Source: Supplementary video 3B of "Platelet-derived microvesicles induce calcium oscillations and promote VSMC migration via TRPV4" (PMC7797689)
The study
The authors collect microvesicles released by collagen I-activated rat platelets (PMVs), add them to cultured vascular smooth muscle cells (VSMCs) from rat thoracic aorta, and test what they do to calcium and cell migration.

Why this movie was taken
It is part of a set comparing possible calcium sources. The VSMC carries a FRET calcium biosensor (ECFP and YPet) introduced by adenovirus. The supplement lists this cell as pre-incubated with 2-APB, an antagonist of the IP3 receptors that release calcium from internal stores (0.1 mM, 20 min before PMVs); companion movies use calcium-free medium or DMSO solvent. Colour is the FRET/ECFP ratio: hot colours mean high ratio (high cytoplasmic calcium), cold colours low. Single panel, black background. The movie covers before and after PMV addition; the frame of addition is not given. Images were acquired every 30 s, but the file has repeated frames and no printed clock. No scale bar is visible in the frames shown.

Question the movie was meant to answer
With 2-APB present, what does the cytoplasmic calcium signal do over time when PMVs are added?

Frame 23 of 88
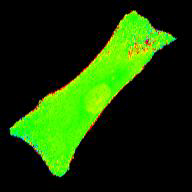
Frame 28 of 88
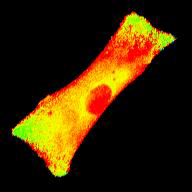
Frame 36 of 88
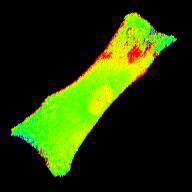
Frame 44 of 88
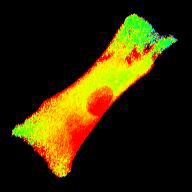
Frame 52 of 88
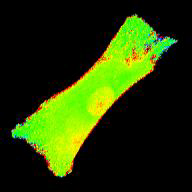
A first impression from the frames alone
One strip of the cell margin behaves as a recurrent calcium initiation site that sharpens with time. Seen: at frames 19 and 24 much of the broader half is raised. By 33, 38, 39, 41 and 44 the highest cytoplasmic signal is concentrated in a strip on one long edge, and the same strip rises again at 46, 49 and 54 (58 repeats 54). It is broader than the bright rim and rises and falls with events, and the side of the nucleus facing it is hottest at 44. Inference: this could be a cluster of release channels close to the membrane, a patch of entry channels, or a place where PMVs have docked and keep stimulating the cell locally. The docking idea is speculative because no vesicles are labelled.

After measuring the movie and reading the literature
One cell edge runs hotter in later pulses
In one muscle cell given platelet vesicles, a strip along one long edge became the hottest part of its broad end in all 8 later calcium pulses, but across the whole cell the strip was clearly hottest in only 6 of 14 pulses, and images 30 seconds apart cannot show where any pulse starts.

What cannot be tested comes first. Whether this strip starts calcium pulses needs fast imaging, raw channel images and labelled vesicles; none exist here. Frames are 30 s apart, and the one timing test possible found no lead of the strip over the other regions.

What is seen concerns one cell. After platelet microvesicles, cytoplasmic calcium rises across the cell and then pulses. I dropped 32 repeated frames and moved frame 10, which by outline belongs with the last frames. Among 14 pulses, the strip beside the broad end is the hottest region in 6, the narrow end in 6, and 2 are ties. So it is not the single site the first reader proposed.

Within the broad end the strip does change. It exceeds both the middle and the opposite edge in 8 of 8 pulses from frame 32, and shows the largest rise in 7 of those 8. Strip minus middle is about -2 in frames 11-20 and +20 to +22 in 31-50, and the gain holds at equal whole-cell signal. It appears at about frames 25-32 and then stays, rather than sharpening steadily.

Several measurements count against a strong reading. The strip edge was already warmer than the opposite edge before stimulation, by 27 units. Its link to pulse size is modest (r = 0.47), and late pulses overlap quiet frames. End-to-end variation is larger than the lateral drift, 13% against 4%. The strip edge moved inwards by 1-2 pixels over the same interval, so shape or focus could produce part of the offset. The nucleus is not specially hot on the strip side at frame 44.

The drug label is unsafe. The supplement calls this movie 2-APB, but Figure 3A shows the same cell as the DMSO control, and its ~500 s panel displays the strip without comment. The cell in movie 3C is the one that figure checks-APB. Nothing about IP3 receptors should rest on this movie.

No pulsing strip was found in 5 other movies. Movie 4C has repeated one-ended pulses; movie 2B and Figure S4A have steady hot edges. Waves from an initiation site in cultured vascular smooth muscle are already known.

What remains is small: in one cell, one edge gained on the middle of the broad end after about frame 30. Local calcium entry, slower clearance, or optics could each explain it, and this movie cannot choose between them.

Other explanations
1. Optics or shape (edge retraction, thickness, focus, channel shift, background subtraction) gives the lateral offset; about 0.3. For: right edge inward 1-2 px by frames 28-32, strip-contra follows rim asymmetry (rho 0.60), filters switched in sequence, inequality before addition. Against: largest rise in strip in 7 of 8 late pulses; both rims hot rather than one hot and one cold. Untested without raw channels.
2. A fixed initiation site; about 0.15. For: 32 and 44 show strip rises of 60 and 69 against 40 and 37 at the opposite edge, with narrow end +10 and -14. Against: narrow end hottest in 6 of 14 pulses, no detectable lead. Untestable at 30 s.
3. PMV docking; about 0.05. Fig. S2A shows adhering spots scattered over other, fixed cells. None labelled here.
4. IP3-receptor or store release despite 2-APB: cannot be argued, because Fig. 3A labels this same cell DMSO.
5. Frame-order artefact: excluded; frame 10 was misplaced, but the change survives moving it and dropping repeats.

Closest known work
Nearest: PMC7797689 (source, opened): the same cell and strip are pictured in Fig. 3A, not described or measured.
Nearest independent: PMC3567057 (passages opened): cites Neylon et al. for calcium waves crossing cultured vascular smooth muscle from an initiation site, and finds endothelin store-depletion waves starting near the nucleus rather than the periphery. Same: regional calcium in vascular smooth muscle. Differs: stimulus, store sensor, 10-s interval.
PMC11048225 (passages opened): FRET calcium in PDGF-treated airway muscle, compartment averages at 1 min. PMC12035895 (passages opened): platelet vesicle adhesion to VSMCs; no local calcium map in the passages.
Abstract only: PMC5702060 (immobile IP3 puff sites, HEK cells), PMC2268754 (sub-membrane upstroke, gut myocytes).
Left as new: only the measured late gain of one edge over the middle, in one PMV-treated cell.

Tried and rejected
Gradual sharpening to frame 60: rejected, plateau after about frame 32. One dominant site: rejected, narrow end hottest in 6 of 14 pulses. Rim only: rejected by transverse profiles. Pixel noise: unlikely, the strip is less noisy than the opposite edge. Strip leading other regions: no lead at 30 s, a test blind to leads of seconds. Strip-minus-rest as evidence of a new offset: withdrawn, it was about 15 before addition; strip-minus-middle is used instead. Frames 57-88 excluded as repeats, frame 10 moved. Movies 1A, 1B, 4A, 4B, 5A, 5B not opened.

